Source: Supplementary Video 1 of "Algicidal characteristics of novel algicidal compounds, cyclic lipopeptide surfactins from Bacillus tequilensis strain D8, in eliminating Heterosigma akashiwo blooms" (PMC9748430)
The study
The authors isolated a bacterium, Bacillus tequilensis strain D8, from coastal seawater at Xiamen, China, during a bloom of the single-celled marine alga Heterosigma akashiwo. They prepared a crude extract from the bacterial culture supernatant (acid precipitation, then chloroform/methanol extraction; dissolved in DMSO) and tested what it does to the alga's shape, viability and photosynthesis.

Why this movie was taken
To follow individual algal cells over time in the presence of the extract, alongside scanning electron microscopy of fixed cells. According to the text, the cells are H. akashiwo treated with 10 µg/ml D8 crude extract. It is a single panel that appears to be transmitted-light colour microscopy; no fluorescent marker or stain is mentioned, so the yellow-brown colour is probably the cells' own. The paper says that plastids are arranged neatly at the surface of untreated cells. No untreated control is shown in this movie. Frame interval, total duration, time since extract addition and scale are not stated, and no clock or scale bar is visible in the frames supplied. The file has 2371 frames, of which about 471 are distinct.

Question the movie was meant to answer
Does the appearance of the algal cells change during exposure to the extract, and if so, how, and is it the same in all cells?

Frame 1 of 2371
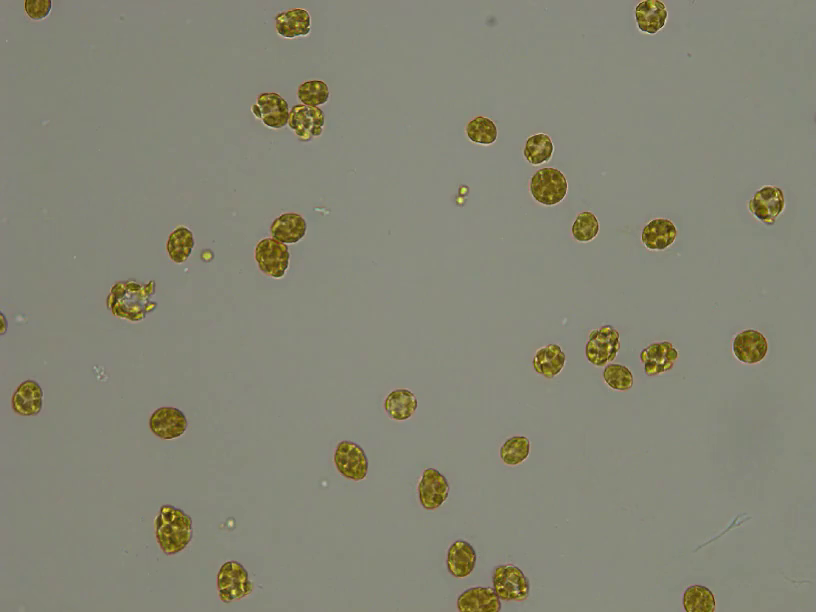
Heterosigma akashiwo is a raphidophyte, a single-celled swimmer with two flagella and no rigid wall. Only its plasma membrane and a thin surface coat hold the cell together, so its shape depends on membrane integrity, cytoskeleton and osmotic balance. Many disc-shaped plastids normally lie just beneath the surface, where they harvest light; their chlorophylls and carotenoids, notably fucoxanthin, probably give the yellow-brown colour here. The experiment asks what the Bacillus extract does to this fragile body. Acid precipitation and solvent extraction would recover lipopeptides such as surfactin, which in other systems insert into and permeabilise membranes, but whether they act here is a guess.

The population is already mixed. Many cells are still compact and smooth-edged, round or oval, with plastids packed throughout the outline. Others are lumpy, their plastids bulging individually at the margin, which suggests that the surface no longer holds them in a smooth layer. One cell has gone further: its plastids form a ragged, open ring around a pale centre, some splaying outward, as expected if the cell has ruptured or nearly so. Small free yellowish bodies may be plastids shed by broken cells. Without a control or a known exposure time, some of this damage could come from handling or mounting.

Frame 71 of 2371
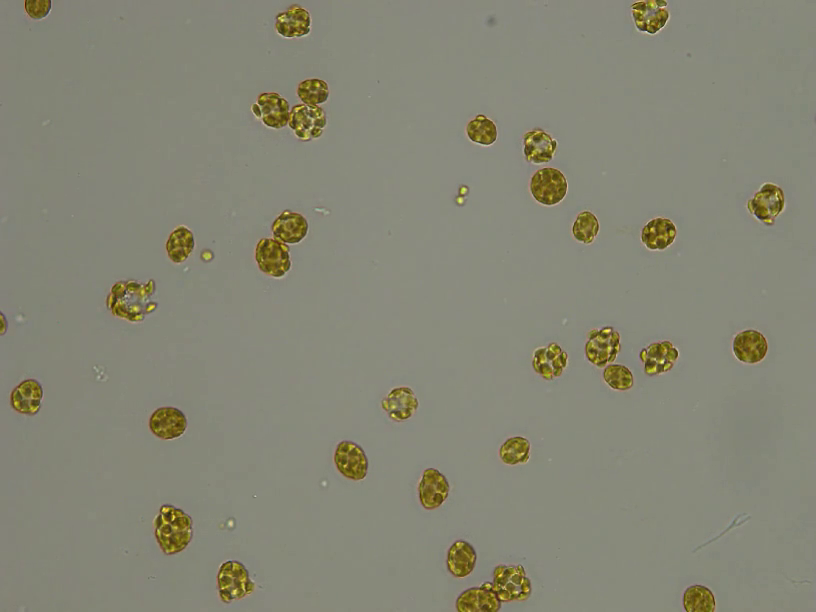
Damage is progressing in individual cells, so the mixed population seen at the start reflects, at least partly, a process still under way. The cell touching the large round one loses its smooth outline early in the interval; its plastids then bulge separately around a clearing centre. A pale-centred cell lower in the field stays round for most of the interval, then becomes knobbly. The cell at the upper right edge opens into a ring of protruding plastids, while others gain only one or two bulges.

The surface layer is probably losing its hold on the plastids, through membrane damage, a weakened cytoskeleton or water entry. Slight widening of some lumpy cells fits swelling, but plastids moving outward could also explain it.

The large round cell and several ovals remain smooth, so neighbours differ in timing or sensitivity. No cell swims away, suggesting motility is already lost, although settling or adhesion could contribute. The already open cell changes little.

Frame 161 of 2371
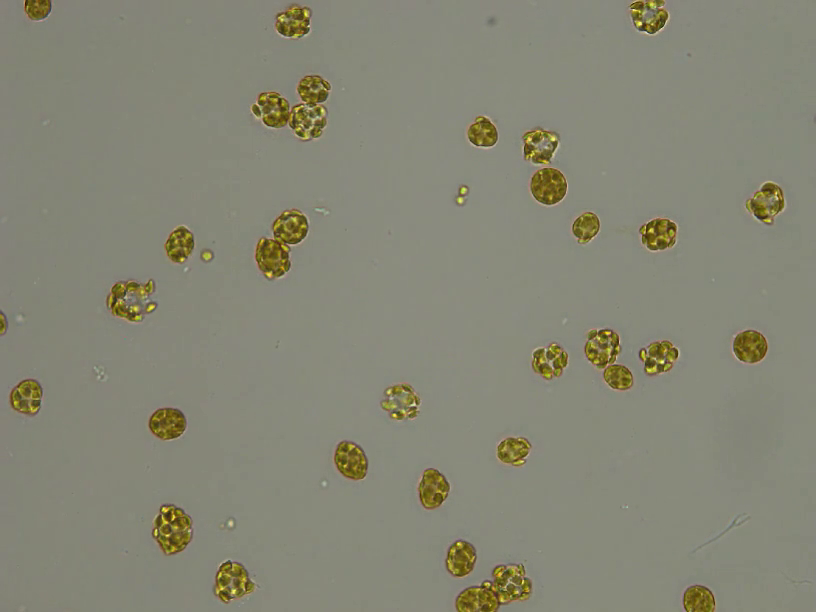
The cells are coming apart gradually rather than bursting. In the pale-centred cell lower in the field, the plastids separate into a loose ring of distinct bodies with clear gaps between them. The cell touching the large round one becomes angular as its plastids push out at the corners. In both, the plastids move apart over much of the interval yet stay with the cell, so something still tethers them, probably remaining membrane, cytoplasm or sticky surface coat. They also keep their colour, which argues against rapid pigment loss but does not show that photosynthesis still works.

More cells are entering the early stage. Two small ovals and the oval to the right of the large round cell now have plastids projecting from the rim, as if local patches of surface yield first. Local membrane weakening or loss of cortical support could both do this.

The large round cell and several ovals still hold a smooth outline, and the most open cell barely changes, so its collapse may have largely run its course.

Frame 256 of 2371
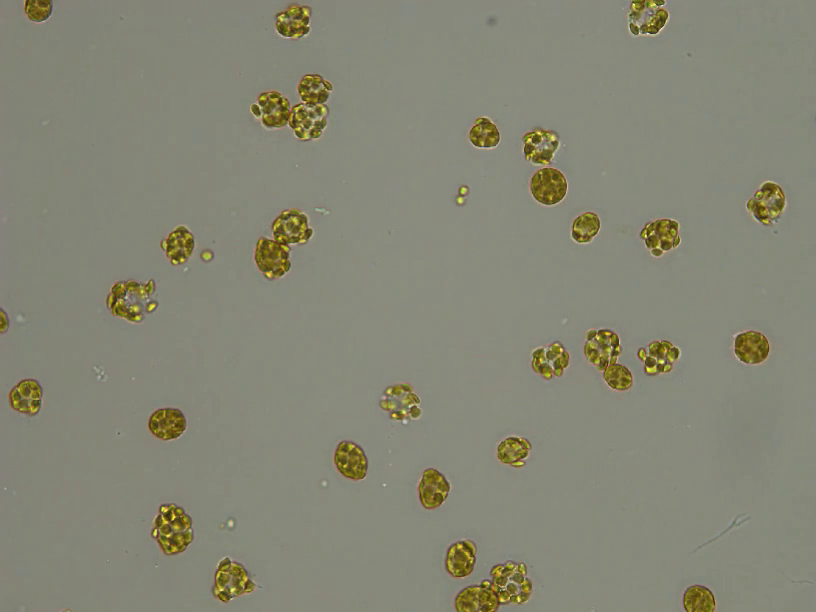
The cell at the upper right edge gives way abruptly, so membrane failure in this extract-treated population is not always slow. Its plastids had already been splaying; early in the interval, within about 30 frames, the side of the cell opens, plastids shift outward and pale granular material lies in and beyond the gap. A weakened plasma membrane that finally tears and lets cytoplasm out would do this. The lumpy cell at the right edge also seems to leak: fine granules appear just outside its lower side from mid-interval and stay, while its plastids remain clustered.

Elsewhere the surface yields locally. The oval to the right of the large round cell pushes a plastid out at its lower edge and keeps it there, and two cells on the left each gain a similar bulge.

The small oval below the large round cell shows that a bulge can change form: its narrow projecting plastid draws close and becomes a flush cap at the same end. The cell may have rolled, or a surface that still holds may have pulled the plastid in. In the pale-centred cell, some plastids now look rounder, possibly from swelling or turning face-on. The large round cell still holds its smooth outline.

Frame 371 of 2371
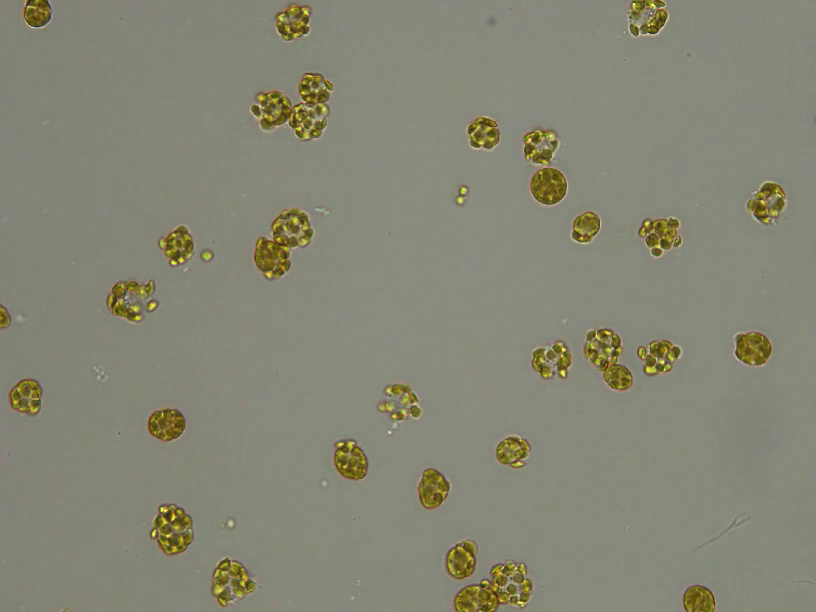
The surface layer is failing at more sites per cell, and cells that had held out are joining in. The oval to the right of the large round cell, which had one lasting bulge, now has plastids projecting separately around much of its rim, as expected if a weak patch spreads or further patches give way. The cap of the small oval below the large round cell stands out as a distinct lobe, so that cell did not recover. A smooth oval near the pale-centred cell pushes plastids out at one end from early in the interval, and the round cell at far right loses its even contour on one side.

In the lumpy cell beside the lower-left cluster, the surface appears to break. Around mid-interval its lower side opens between two plastids and pale granular material collects in the gap, probably cytoplasm from a small tear; the plastids around it barely scatter, so the loss stays local.

Small pale bodies drift outward beside the pale-centred cell, possibly vesicles or leaked cytoplasm, while its plastids remain coloured. The large round cell remains smooth, and the most open cell is nearly unchanged.

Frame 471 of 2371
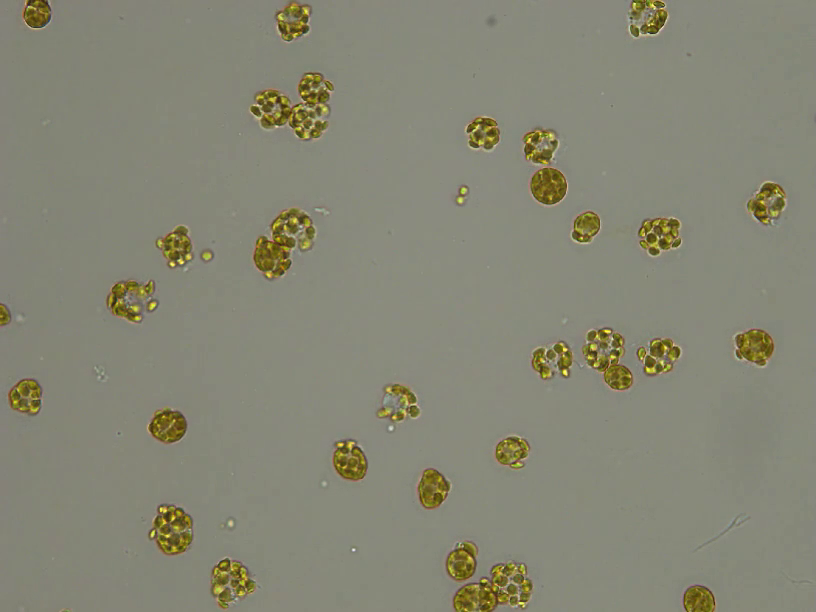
Treated cells now show both outcomes of a weakened surface, opening and sealed bulging. The upper cell of the touching pair at centre-left opens during the first half of the interval: plastids move off on its free side and leave a gap with pale granular material, as expected if the plasma membrane tears there and cytoplasm escapes. The largest cell of the central-right cluster loosens over the same period, its plastids separating around granular material.

The far-right cell takes the other course. Its one-sided unevenness becomes distinct bulges on the left and at the lower edge, and they persist, yet the rest of its body stays round and densely packed. The surface there gives way locally while still confining most plastids, which fits focal membrane weakening or loss of cortical support.

In the pale-centred cell, a smooth, pale, rounded compartment takes shape within the ring of plastids over the first half of the interval and then holds. This could be swollen cytoplasm, a vacuole or the nucleus; without a stain, they cannot be told apart. The oval to the right of the large round cell spreads further, the large round cell still holds, and the most open cell barely changes.

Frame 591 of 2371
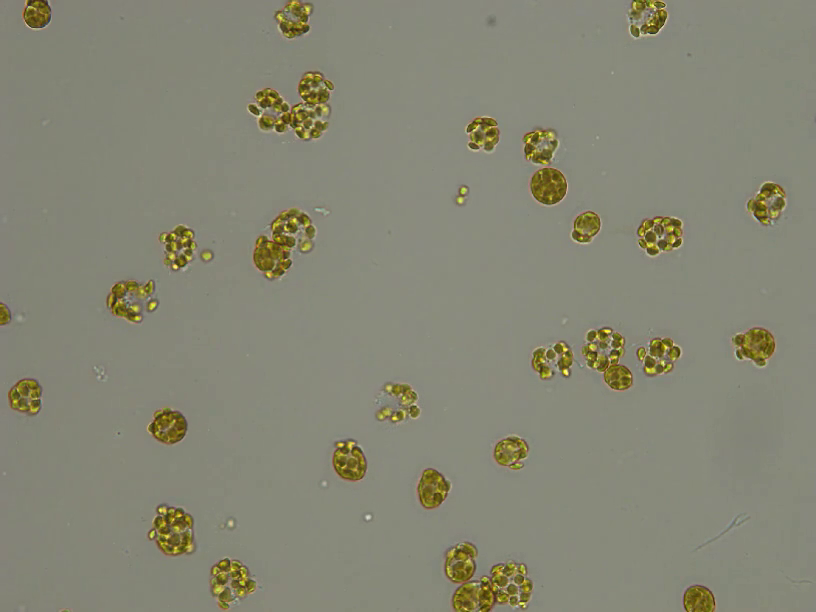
The pale-centred cell appears to lose its last large intact compartment. Its smooth, pale area stays bounded through the first half of the interval; then its outer edge frays, and over roughly the next 50 frames it gives way to fine granules beside a loose arc of still-coloured plastids. This fits rupture of a swollen, membrane-bound space, probably residual cytoplasm or a vacuole, better than a nucleus, although a focus shift could contribute.

The left cell of the upper trio opens as well. Its plastids part in the first half of the interval, leaving a gap on its outer side with little but pale residue, and then hold that arrangement. The lumpy cell beside the lone free plastid loosens into a cluster of separate plastids without a clear opening. Both clusters stay together, so some membrane, cytoplasm or surface coat probably still links the plastids.

The far-right cell's bulges become more distinct while its main body rounds up, so a surface can shed plastids locally and still confine the rest. The large round cell stays smooth, so its surface still resists.

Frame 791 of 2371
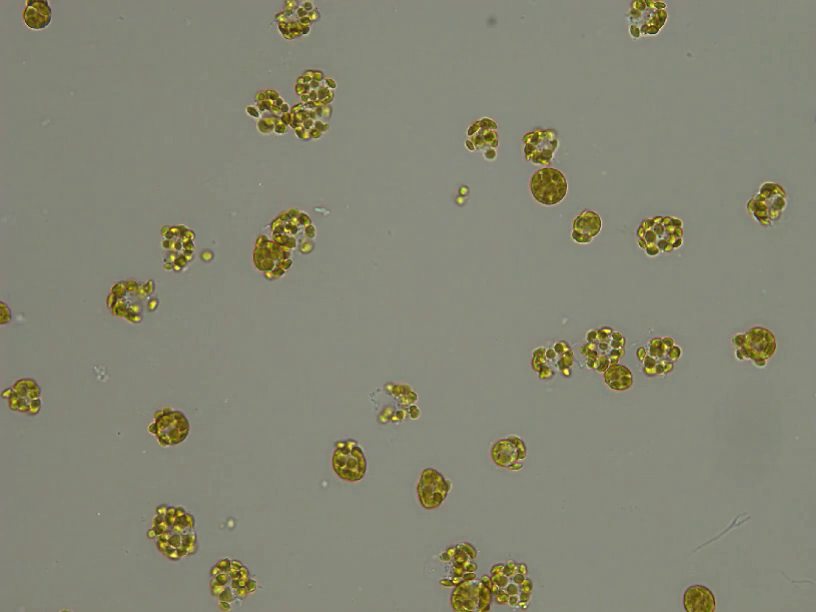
Several treated cells open in this interval after long loosening. The upper cell of the cluster at the bottom edge keeps a largely rounded body at first, then opens on one side within about 50 frames: its plastids splay out, pale granular material lies beside the gap, and little changes afterward. This fits rupture of a weakened plasma membrane with loss of cytoplasm. The rounded cell touching it stays intact, so the break does not spread by contact. The cell at the top edge opens in the same period, its plastids swinging outward on one side of a cleared centre. Late in the interval, the upper cell of the trio, still a rounded body with a few plastids outside it, becomes a cluster of separate plastids.

Elsewhere change is local. The cell to the left of the large round cell's upper neighbour lets one plastid move clear of its body, and the left-edge cell pushes a plastid out and keeps it there. The small cell right of the pale-centred cell holds a smooth, rounded body with displaced plastids on one side, so a sealed surface probably still confines the rest.

The large round cell keeps its shape, and opened clusters hold together.

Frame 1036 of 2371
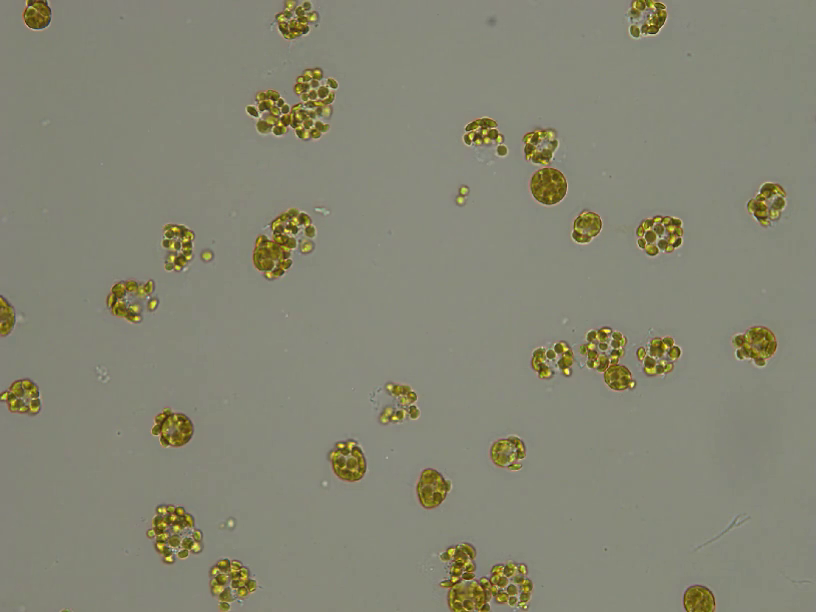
Two more treated cells give way after a long phase of loosening. In the large plastid cluster at lower left, pale granular material shows on one side from the start of the interval; over about 100 frames the gap widens and plastids splay outward, and then little changes. The small cell to the left of the large round cell's upper neighbour opens in the first half: faint residue spreads beneath it, its plastids draw into an arc above the gap, and the plastid that had moved clear is left alone. Both fit a weakened membrane finally letting cytoplasm out.

The round cell above the lower-left cluster follows another course. A few plastids now stand outside it on one side, while the rest of the cell is a smooth, distinct sphere still packed with plastids. A sealed membrane probably encloses that sphere and rounds up under tension, with the outer plastids held in blebs or stuck to the surface. So pushing plastids out of the cortex need not mean immediate lysis.

The small cell beneath the central-right cluster gains a lasting bulge, while the large round cell stays smooth.

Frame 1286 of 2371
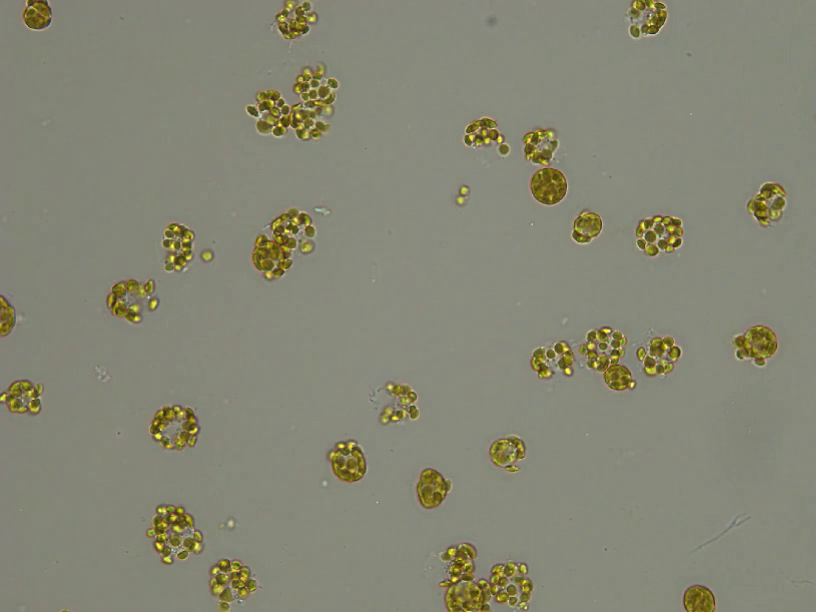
The treated cell above the lower-left cluster loses the smooth sphere that had outlasted its first bulges. It holds this shape through the early interval; then a pale centre appears, the outline turns knobbly within about 30 frames, and plastids rearrange into a ring around a finely granular middle. The ring goes on widening for about another 100 frames, so that the cell covers roughly a third more area than before, and then settles. The quick start fits a weakened plasma membrane giving way, probably with loss of cytoplasm or collapse of a central vacuole, although no plume of contents is seen escaping. The slower widening afterward fits plastids relaxing outward once nothing holds them in. The rounded stage delayed opening rather than preventing it.

Elsewhere, change is slower. The left-edge cell pushes another plastid outward, on the side facing into the field, and keeps it there. The rounded cell at the bottom edge still holds its outline. The large round cell remains smooth, and already opened cells barely change, their plastids still coloured.

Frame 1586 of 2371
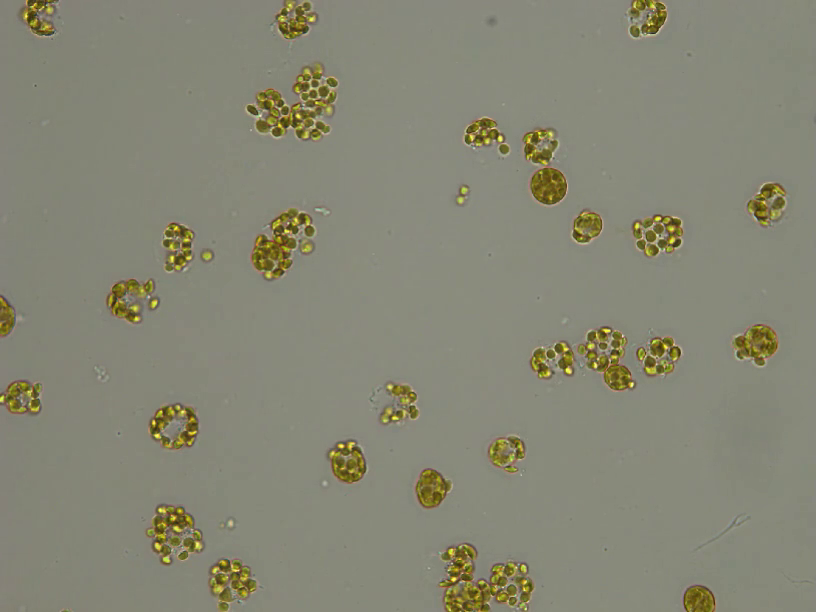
The treated cell at the upper left edge goes from compact to open within this one interval, so late responders can break down once they start. It begins rounded with closely packed plastids, then pushes plastids out within the first 20 or so frames. It stays knobbly around a clearing centre for well over 100 frames, and about two-thirds of the way through it opens on one side within some 25 frames. An arc of plastids beside faint granular material remains, and small specks drift away nearby. That order, bulging and then opening, repeats what other cells did and fits a weakened surface layer followed by membrane rupture and probably loss of cytoplasm. The cell is cut by the field edge, so part of the event may be hidden.

The lower cell of the touching pair at centre-left keeps a rounded body with plastids caught outside it, and that body's outline grows more distinct. The rounded cell at the bottom edge keeps its contour while its plastids become easier to tell apart. The ring-shaped cell above the lower-left cluster keeps its plastids together around a clear centre, so something still holds them after opening.

The large round cell and the one near the lower right edge stay smooth. Such uneven timing could reflect differences in membrane state, cell-cycle stage or local dose, which this movie cannot separate.

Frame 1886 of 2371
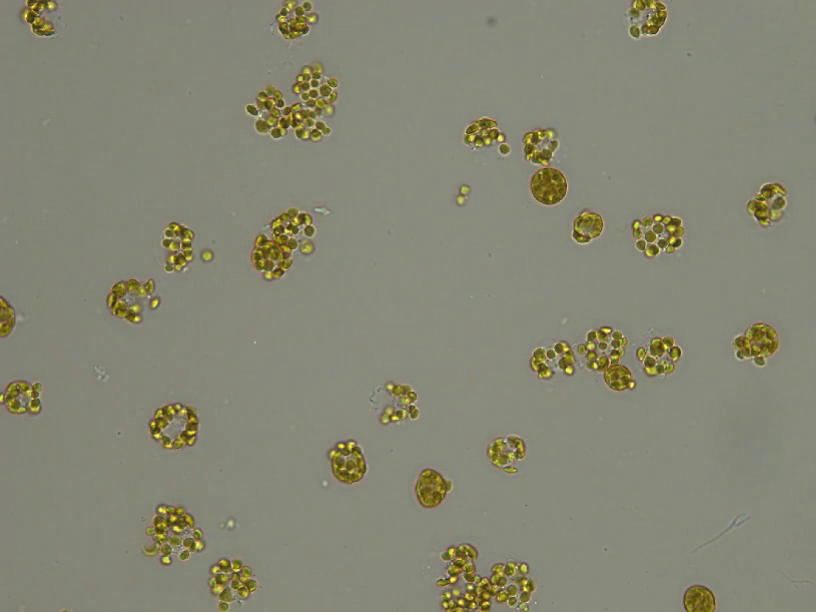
The rounded cell at the bottom edge breaks up, the last large cell there to lose its outline. Its plastids turn into distinct bodies around a third of the way through, then over about 100 frames they move apart and a pale gap opens on the side facing its ruptured neighbour. This fits loss of a membrane that was still confining cytoplasm. The neighbour had opened long before, so contact alone did not trigger it.

Other sealed bodies hold. The small cell to the right of the pale-centred cell keeps a rounded outline beside its displaced plastids, though its centre is pale. The lower cell of the touching pair at centre-left stays a rounded body with plastids caught outside it. Such a stage can therefore last a long time, as if the remaining membrane has resealed or not yet been weakened enough to tear.

In the lower-left cluster, one bright compact body at the margin swells and, within about 70 frames, becomes a pale sac with its pigment pushed into a crescent. A plastid taking up water once exposed to seawater could do this, although a pigmented vesicle is also possible. Plastids elsewhere mostly keep their colour, and the large round cell remains smooth.

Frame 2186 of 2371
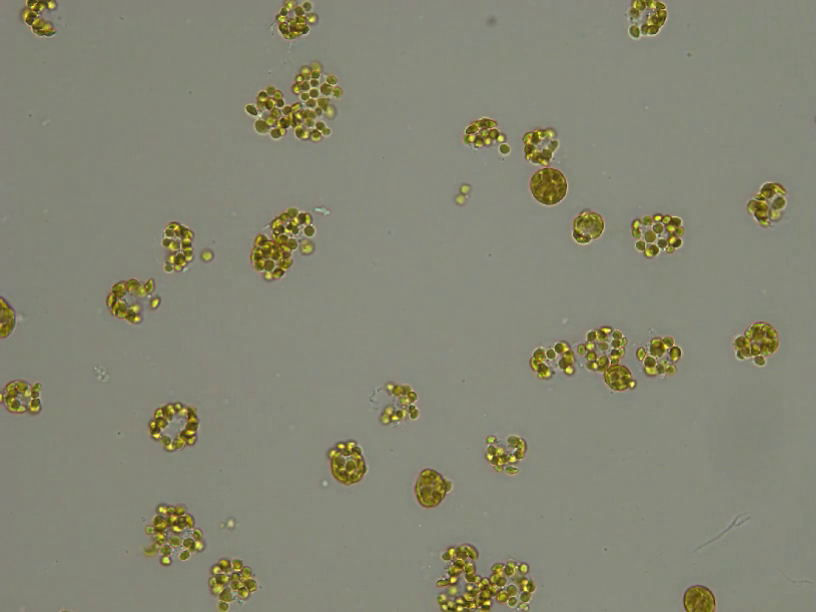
The small cell to the right of the pale-centred cell finally opens, early in the interval. Its rounded body had held beside displaced plastids for a long time; within about 50 frames the outline breaks, bright granules appear at the gap, and the plastids it had enclosed separate into an open arc that then changes little. A sealed body, once it forms, can thus still fail late and quickly, as expected if its membrane had been weakened all along.

The lower cell of the touching pair at centre-left does not follow it. Its body keeps a rounded outline with plastids caught outside, and only the plastids inside become easier to tell apart. The bottom-edge cell that broke up before still has plastids shifting slowly around its gap, so opened cells can go on relaxing.

In the lower-left cluster, the pale crescent keeps its extent but becomes fainter and less sharp, more likely tilting or moving out of focus than bursting. Most other plastids stay coloured, opened cells hold nearly the same arrangement, and the large round cell and the one near the lower right edge still resist.

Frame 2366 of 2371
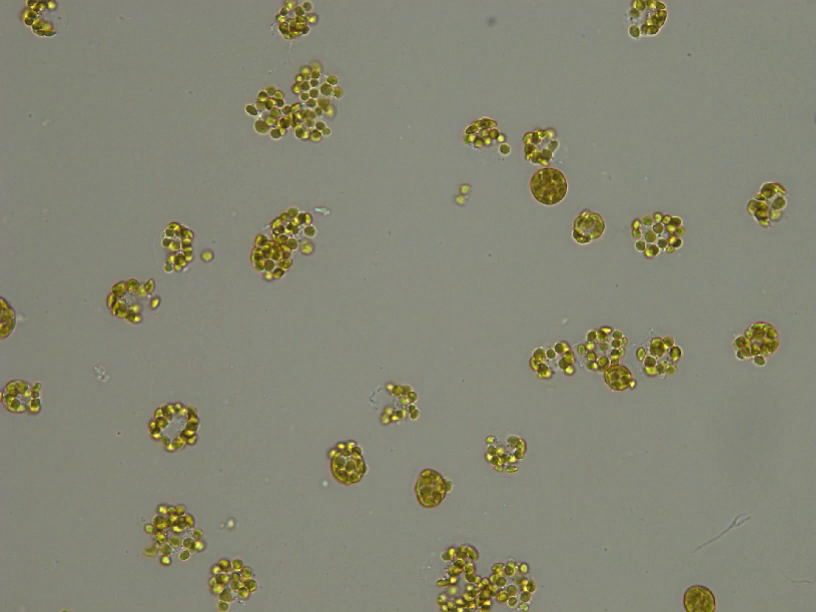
The treated population hardly changes over this last stretch. No further cell opens, and the small shifts of plastids within loosened cells are too slight to count as new steps. Several cells remain in between, including the far-right cell and the small round one below and to the right of the large round cell: a rounded body still holds together while plastids bulge from one side. Their surfaces are failing locally but have probably not ruptured, and this quiet period is too short to say they have stabilised.

Opened cells keep their plastids clustered and coloured, so cell structure has failed well before any visible bleaching; whether those plastids still photosynthesise cannot be judged here. The large round cell and the one near the lower right edge remain smooth, though smoothness alone does not prove they are alive. The response is therefore clear but uneven, running from plastid bulging to opening in many cells. Without an untreated control, the movie alone cannot assign all of it to the extract.

